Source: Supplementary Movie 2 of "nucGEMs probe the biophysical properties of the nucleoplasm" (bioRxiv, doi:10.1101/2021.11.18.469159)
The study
The authors make genetically encoded fluorescent nanoparticles (GEMs), about 40 nm across, from an encapsulin scaffold protein fused to the fluorophore m-Sapphire. They track the particles in yeast and mammalian cells to study the physical properties of the cell interior. The nucGEM version carries a nuclear localization signal at the N-terminus of the scaffold; the cytGEM version (labelled cytoGEM in the frames) does not.

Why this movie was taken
It shows both probes in live human pancreatic nestin-expressing (hPNE) cells. Top row: a cell expressing cytGEMs. Bottom row: a cell expressing nucGEMs. In each row, left is SiR-DNA (magenta, a DNA dye showing the position of the nucleus), middle is GEMs (cyan), right is the merge. Spinning disk confocal, single focal plane, 100 Hz (10 ms per frame), 400 frames; the printed clock runs from 0.00 to 3.99 s. Playback is in real time. Scale bar 10 µm.

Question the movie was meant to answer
Where are the particles of each probe relative to the DNA-stained nucleus, and how do they move over about 4 s?

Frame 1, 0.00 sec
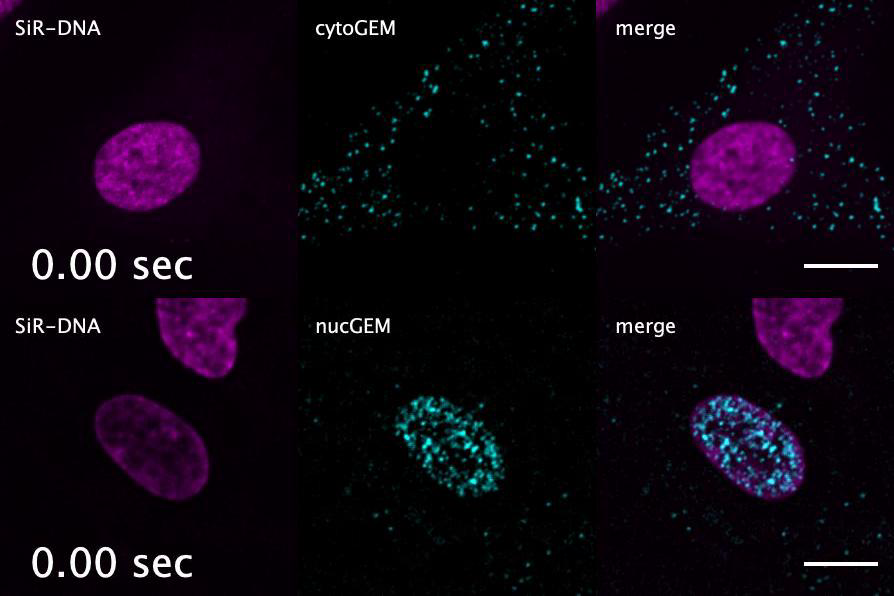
These human pancreatic cells carry GEMs, 40 nm protein shells that assemble from many encapsulin-m-Sapphire subunits and serve as inert tracers about the size of a large macromolecular complex. From other work, thermal and ATP-dependent agitation moves such particles, while crowding, cytoskeleton, membranes and, in the nucleus, chromatin restrict them. Nuclear pores let small proteins diffuse through but block passive passage of a shell this large. An NLS recruits importins, so nucGEM subunits are probably imported and assemble inside. Tracking every 10 ms will probe how freely each compartment lets particles move.

At this instant the two probes occupy largely complementary compartments. CytGEMs are scattered through the cytoplasm and leave a void matching the SiR-DNA-stained nucleus, with only a few at its edge, showing that the envelope excludes them. NucGEMs crowd inside their nucleus, with only sparse, fainter puncta outside, perhaps particles assembled before import or out of focus. They are uneven within it: gaps may mark nucleoli or dense chromatin, though one optical section cannot settle this. The neighbouring nucleus has almost no GEMs, so that cell probably expresses little probe. Larger or elongated spots could be clusters or neighbouring particles unresolved by light. A single frame cannot yet reveal mobility.

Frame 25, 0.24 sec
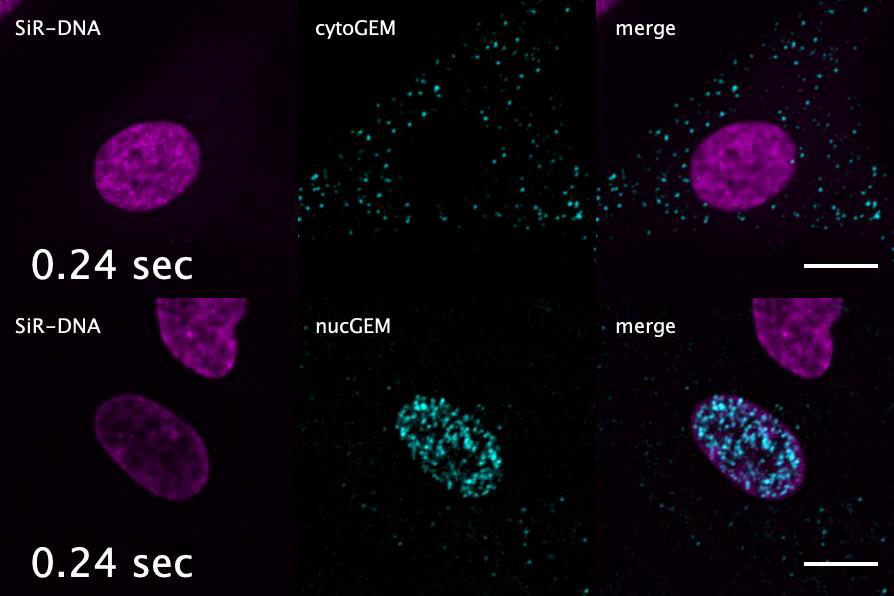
Both GEM populations are jostling quickly but staying in their own compartments, as expected for thermally and metabolically agitated particles in crowded fluid bounded by membranes. Within 0.24 s, individual cytGEMs have shifted, appeared or faded in no shared direction, so net flow or coordinated motor transport does not dominate. Some fading is probably particles diffusing out of the thin optical section. The elongated cytGEM spot toward one side of the cell breaks into separate puncta by about 0.08 s, favouring close neighbours over a stable aggregate.

NucGEMs also rearrange inside their nucleus, so many are mobile rather than fixed to chromatin. They are too dense to follow one by one by eye, but their pattern as a whole blurs out more slowly than the cytGEM pattern, at half the rate or less over this short stretch. That suggests chromatin and other nuclear structure hinder them more, although one nucleus and 0.24 s are a small sample. Rims of the DNA-stained area remain sparse in GEMs, possibly because peripheral heterochromatin limits access, though a focal or timing offset could contribute. SiR-DNA is a single repeated still image, so it says nothing about chromatin movement.

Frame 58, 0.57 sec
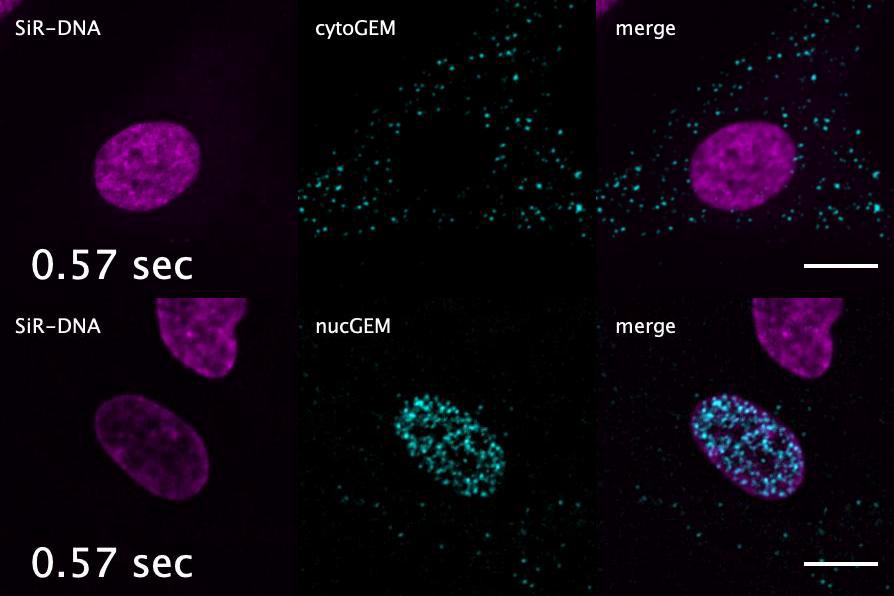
The particles keep wandering locally while the compartments and their internal obstacles hold. CytGEM mobility looks uneven: many puncta shift or vanish from the section, including the bright one along the upper cell margin, gone by 0.57 s, yet a bright group near the cell's far corner stays within about a micrometre throughout. Its particles are probably slowed or caged locally by cytoskeleton or membranes, or are larger clusters; newcomers replacing leavers could look similar. CytGEMs still do not invade the nucleus, but one or two hold a place on one stretch of its rim.

NucGEMs reshuffle too, but a gap about 3 µm wide on one side of the nuclear centre persists, carrying about a third of the average GEM signal, where SiR-DNA is also dim. A smaller GEM-poor pocket lies across the centre from it. This favours nucleoli over dense chromatin, since a nucleolus is DNA-poor and packed with RNA and protein. At the rate this nuclear pattern spreads, particles cover close to a micrometre in 0.57 s, so slow refilling of a gap this wide is not yet excluded; a gap lasting seconds would be stronger evidence of an obstacle.

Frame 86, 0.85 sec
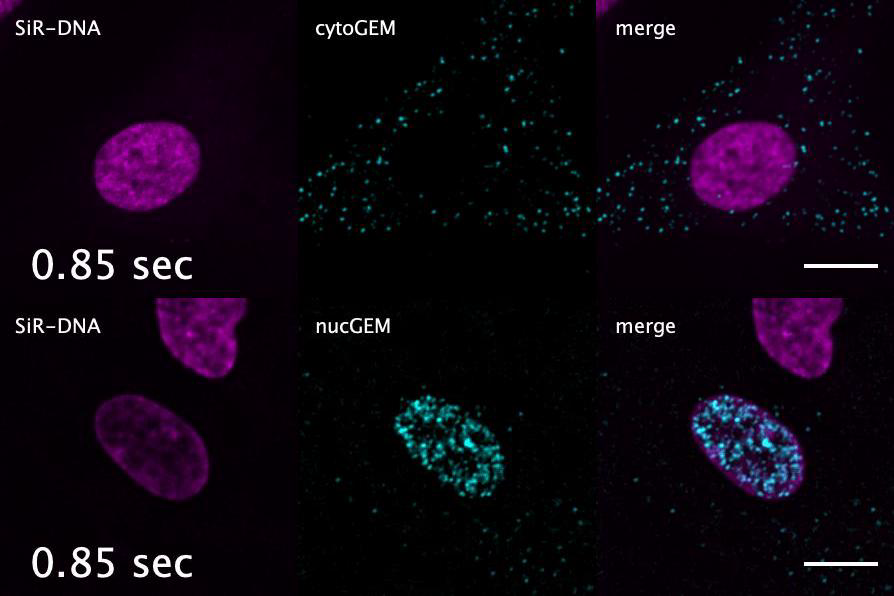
Diffusive mixing continues in both compartments without any visible exchange across the nuclear envelope. In the cytoplasm, the bright group at the cell's far corner has loosened by 0.85 s into ordinary puncta within a few micrometres, while the total GEM signal there has fallen little. This argues against one lasting cluster: several particles lie close together and now spread apart, though something at that corner may still slow their departure. CytGEMs beside the nucleus, including a bright close pair, remain at its rim.

Inside the other nucleus, nucGEMs form a brighter patch beside the larger gap. The place is not new: averaged over the patch, GEM signal has been roughly twice the nuclear average since the start, and only its peak brightness flickers as particles overlap. A site that stays rich while its particles rearrange is more likely open nucleoplasm between obstacles than a condensate, although weak binding would look similar. The DNA-dim gap stays mostly open although its edges shift, modestly strengthening the case for an obstacle such as a nucleolus.

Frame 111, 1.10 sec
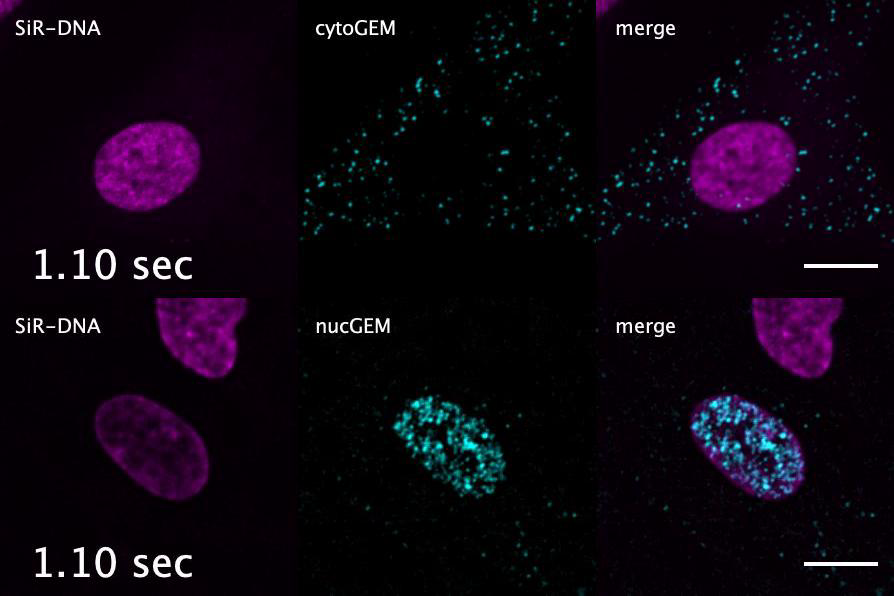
NucGEMs keep mixing, but the nuclear patch noted at 0.85 s is a lasting place rather than a passing crowd. Its outline and brightest point change every few frames, yet the signal there stays at about twice the nuclear average through 1.10 s. Free particles would have spread roughly a micrometre by now, so this site probably is a well-connected pocket of nucleoplasm, or holds particles weakly. A compact bright spot at one nuclear end also returns to almost the same point in most frames since about 0.6 s, so it may be a slow particle or cluster. The pockets either side of the nuclear centre remain poor in nucGEMs, still compatible with nucleoli, though their outlines keep changing.

CytGEMs remain abundant around a nearly empty nucleus. A few faint puncta overlie its lower part, one about 1.7 µm inside the outline since about 0.7 s. It makes no progress inward, so it probably sits in cytoplasm above or beneath the curved envelope. A bright spot or pair persists beside the nucleus, within about half a micrometre of its earlier position, so perinuclear membranes or cytoskeleton may slow it, although replacement by other particles is possible.

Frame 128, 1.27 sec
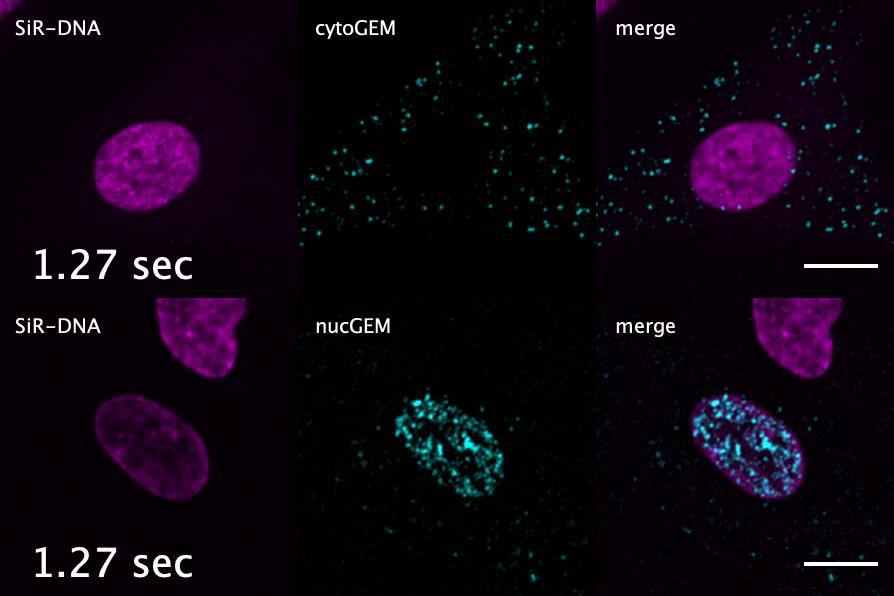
Both GEM populations keep diffusing within their own compartments, with no change in where they can go. Over this 0.17 s, cytGEM puncta reshuffle on both sides of the nucleus without a shared direction, still as expected for undirected motion. The bright pair beside the nucleus no longer stands out; only a weaker punctum lies near its former position. The particles may simply have separated or left the section, yet a neighbouring punctum stays on the same stretch of nuclear rim, so slowing beside the envelope remains possible. CytGEMs still avoid the nuclear interior, apart from a few overlying its lower margin.

NucGEMs are densest again at the patch seen at 1.10 s, which now carries more than twice the nuclear average, though its shape and brightness change in between. After more than a second, chance overlap alone is an unlikely reason for the same place to stay rich; a pocket of accessible nucleoplasm between obstacles that particles repeatedly visit fits better. The GEM-poor areas beside it also persist, with shifting edges, so nucleoli are still a reasonable but unproven explanation.

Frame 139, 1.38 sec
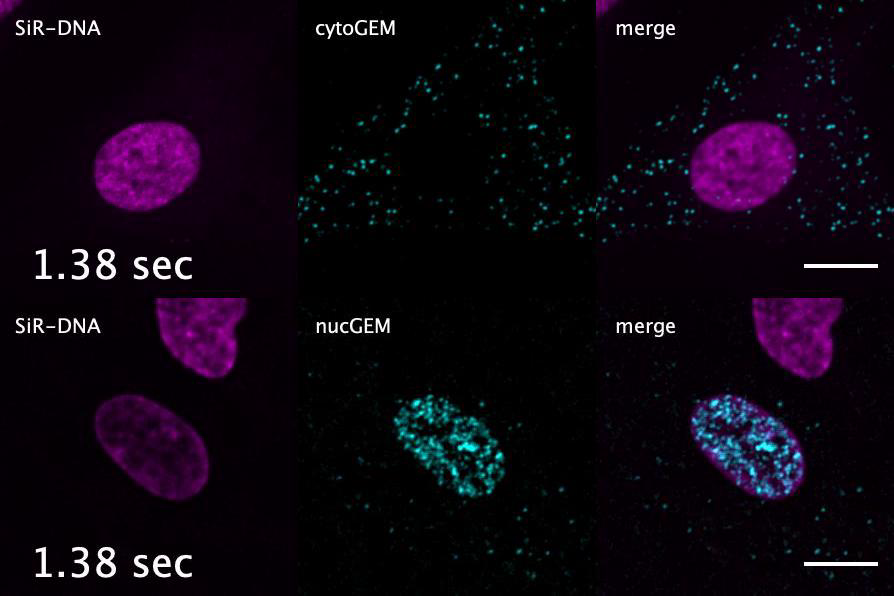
Over this 0.11 s, nucGEMs mix locally while staying locally crowded, and the nuclear barrier holds in both cells. The bright nucGEM patch toward one side of the nucleus stays in place, although its shape and brightness fluctuate. Particles of this size move only about a third of a micrometre in that time here, so this interval alone proves little; but the same patch has now been rich for 1.4 s, long enough for free particles to spread more than a micrometre. That strengthens the case for a favoured pocket of nucleoplasm.

Another bright nucGEM spot nearer the nuclear centre loses its prominence, and a small gap ringed by particles near one nuclear end is clear around 1.31–1.32 s, then less distinct by 1.38 s. A gap that brief is probably a fluctuation in particle positions, unlike the larger DNA-dim gaps, which stay open. CytGEMs again rearrange without a shared direction, and the few faint puncta over the lower nuclear edge remain marginal, with no sign of entry.

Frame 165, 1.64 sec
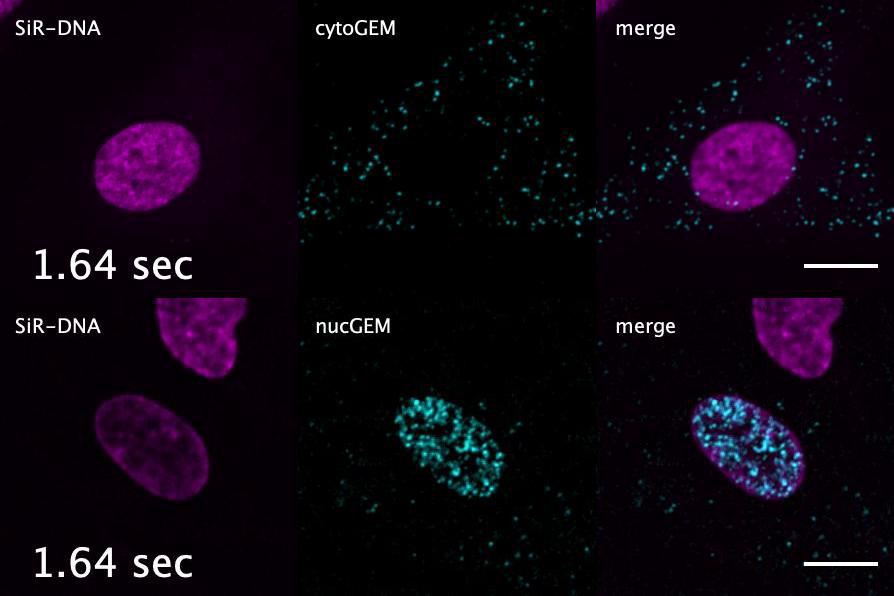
NucGEMs keep mixing inside the nucleus, and the bright patch toward one side changes from a compact blot to a branched string of puncta by 1.64 s. Its particles loosen without an abrupt jump, which argues against a rigid cluster. The place itself stays rich, at about twice the nuclear average, so particles seem to pass through a favoured pocket rather than leave it empty.

GEM-poor channels still cut through the nuclear centre, changing shape between frames. Free particles would have spread more than a micrometre since the start, so continued sparseness here, where SiR-DNA is dim, favours nucleoli as obstacles.

A few faint puncta just outside this nucleus remain outside. If they carry the NLS, they may be shells assembled in the cytoplasm, or released there when the envelope broke down in the last division, and now too large for efficient import. In the other cell, cytGEMs reshuffle without shared direction; brighter puncta overlie the lower nuclear edge, but none visibly crosses inward.

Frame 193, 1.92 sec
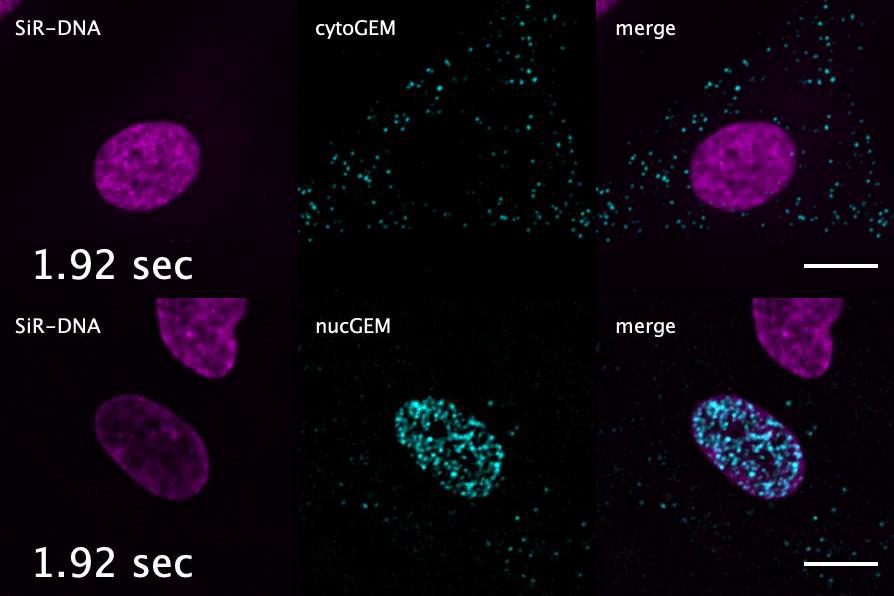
NucGEMs thin only partly at the bright patch while still avoiding the pockets beside the nuclear centre. The branched string seen at 1.64 s breaks into separate puncta over roughly the next 0.2 s, so the string was a transient alignment of mobile particles; the site still holds well above the average signal at 1.92 s. A rounded gap about 2 µm wide then stands out, within the smaller of the two areas that have been GEM-poor since early in the movie. The larger area, across the centre, also stays sparse. Their outlines fluctuate as particles pass, but sparseness lasting nearly 2 s, where free particles would have refilled them, supports obstacles such as nucleoli; a nucleolar marker would be needed to confirm it.

In the other cell, the bright cytGEMs overlying the lower nuclear edge are no longer prominent, and none can be seen moving into the interior. That fits particles passing above or below the envelope and leaving focus. A few puncta just outside the nucGEM nucleus also remain outside.

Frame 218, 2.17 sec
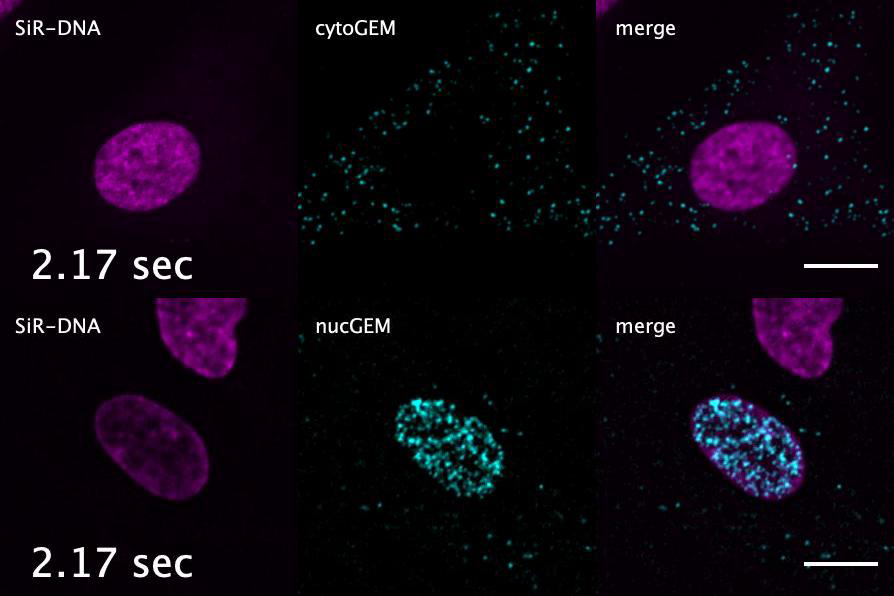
Both populations keep mixing within unchanged boundaries, while particles blur the edge of one nuclear gap. The rounded GEM-poor region near the nuclear centre stays open, with shifting edges, to about 2.13 s. By 2.17 s, nucGEMs encroach on its border and it reads as an irregular dark area. A nucleolus should keep its shape over this time, so the crisp rounded outline at 1.92 s probably came partly from chance particle positions. Averaged over these frames, though, both pockets flanking the centre still hold only about half the nuclear average or less, so an obstacle probably remains, with particles passing above or below it within the optical section.

NucGEMs also remain sparse along one long flank of the DNA-stained nucleus, where their outline is indented. Limited access there is plausible, as is a focal or timing offset from the DNA image.

In the other cell, the cytGEM group along the upper margin disperses into separate puncta. One or two cytGEMs stay on the nuclear rim through this interval, and none visibly moves into the nucleus.

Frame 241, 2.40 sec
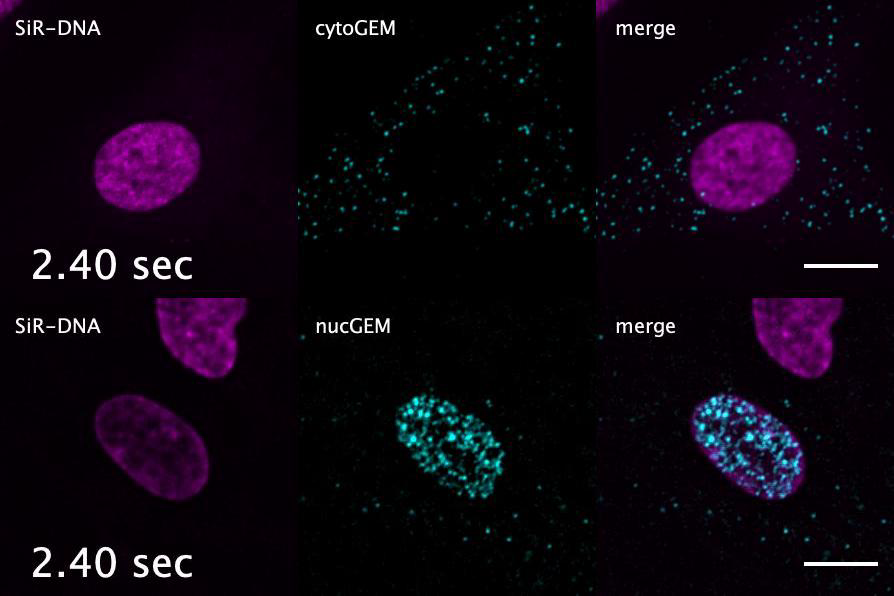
NucGEMs rearrange within their confined space without becoming scarcer. The crowd at one end of the nucleus resolves into more separate puncta by 2.40 s, but that end stays about twice as rich as the nuclear average, with a compact bright spot still near the place it has held since about 0.6 s. Undirected diffusion explains the reshuffling; the lasting spot could be a slow particle or cluster, or a small pocket that keeps trapping particles.

A GEM-poor area about 2 µm across becomes clearer just off the nuclear centre by about 2.36–2.40 s, at the margin of the larger pocket. Its changing outline owes something to chance spacing, but the pocket has now been sparse for 2.4 s, which favours an underlying nucleolus or other obstacle, with particles passing above or below it.

The indentation along the nuclear flank looks shallower as puncta occupy it, so my suggestion of restricted access there applies at most to the thin rim that remains sparse.

CytGEMs keep reshuffling: a punctum over one side of the nuclear edge is gone while its neighbour stays on the rim, and another overlies the lower edge, with no visible path into the interior.

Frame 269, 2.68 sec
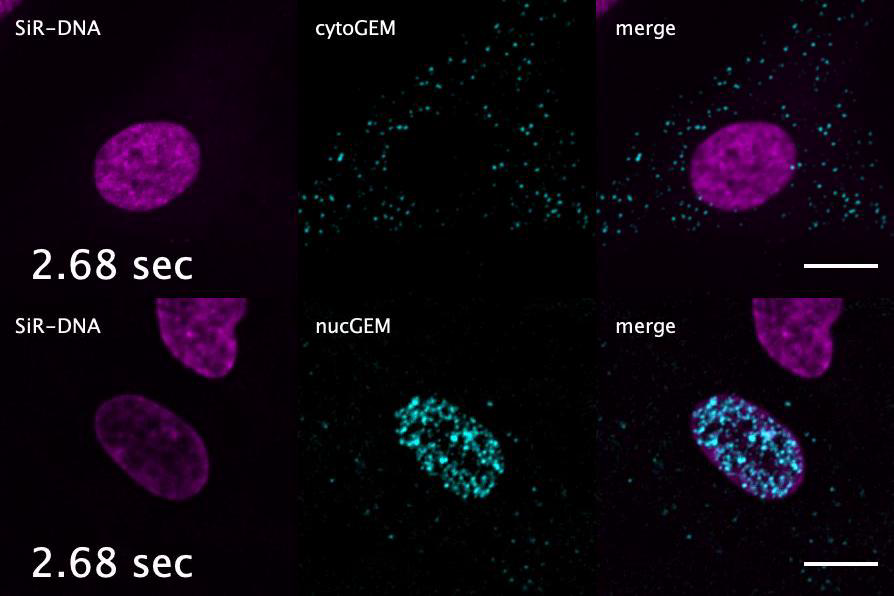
Diffusive mixing continues within the same boundaries, and the slowest particle in view is inside the nucleus rather than outside it. A compact bright nucGEM spot near the nuclear centre stays within about 0.3 µm for most of the 0.28 s, whereas a typical particle in this nucleus would move about half a micrometre. It may be a larger cluster or a particle held between obstacles; replacement by neighbours could also keep one place bright.

A bright punctum outside this nucleus stays a micrometre or two beyond the DNA-stained edge, but wanders up to about 0.7 µm. That is ordinary for particles in the cytoplasm here, so it needs no cage or tether. It shows no approach to the nucleus, so it gives no evidence of import.

The GEM-poor area that was clear at 2.40 s loses its rounded outline by 2.68 s, and another sparse area is evident toward one nuclear end. Outlines of this kind change with a few particles, and the larger pocket as a whole remains at about a third of the nuclear average.

CytGEMs reshuffle without shared direction; a few touch the nuclear edge, but none visibly enters.

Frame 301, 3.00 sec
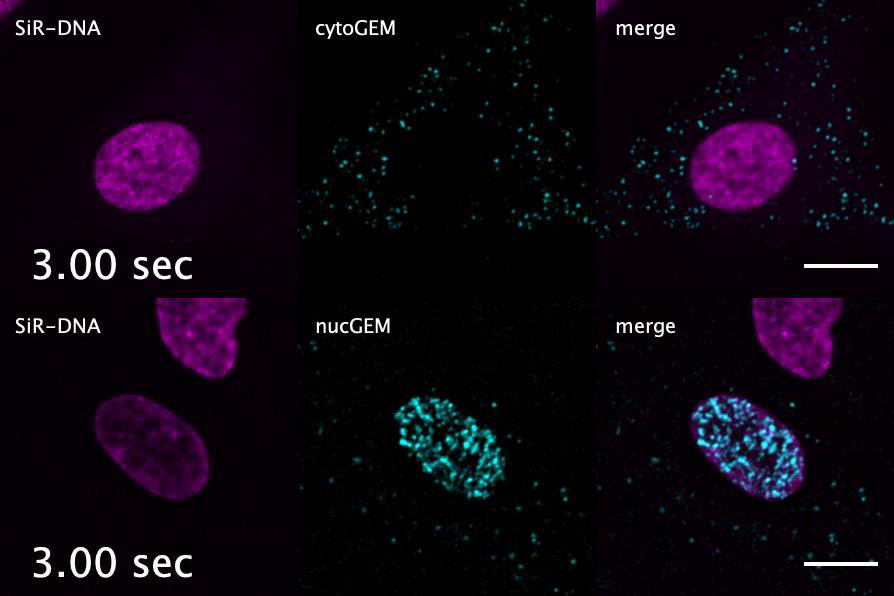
NucGEMs keep redistributing within the nucleus, and the compact bright spot near its centre is lost. It holds its place to about 2.8 s, then drops in brightness by about 2.9 s, leaving irregular short strings at 3.00 s. Its several tenths of a second in one place suggest a slow cluster or trapped particle that then moved on or left focus, rather than permanent binding. The broader patch beside it stays rich, at about twice the nuclear average. A GEM-poor area opens clearly around 2.84 s, then changes outline as puncta line or cross its borders; the larger pocket off the centre remains sparse, which still favours a nucleolus beneath.

The punctum just outside this nucleus stays recognisable but ends about half a micrometre from where it was at 2.68 s. Unhindered particles of this size probably move at least that far in 0.3 s, so slowing is not needed to explain it.

CytGEMs also mix: the bright close pair on one side of the cell separates or leaves focus. Two puncta now sit together on the nuclear rim that has been occupied through much of the movie, with no visible entry.

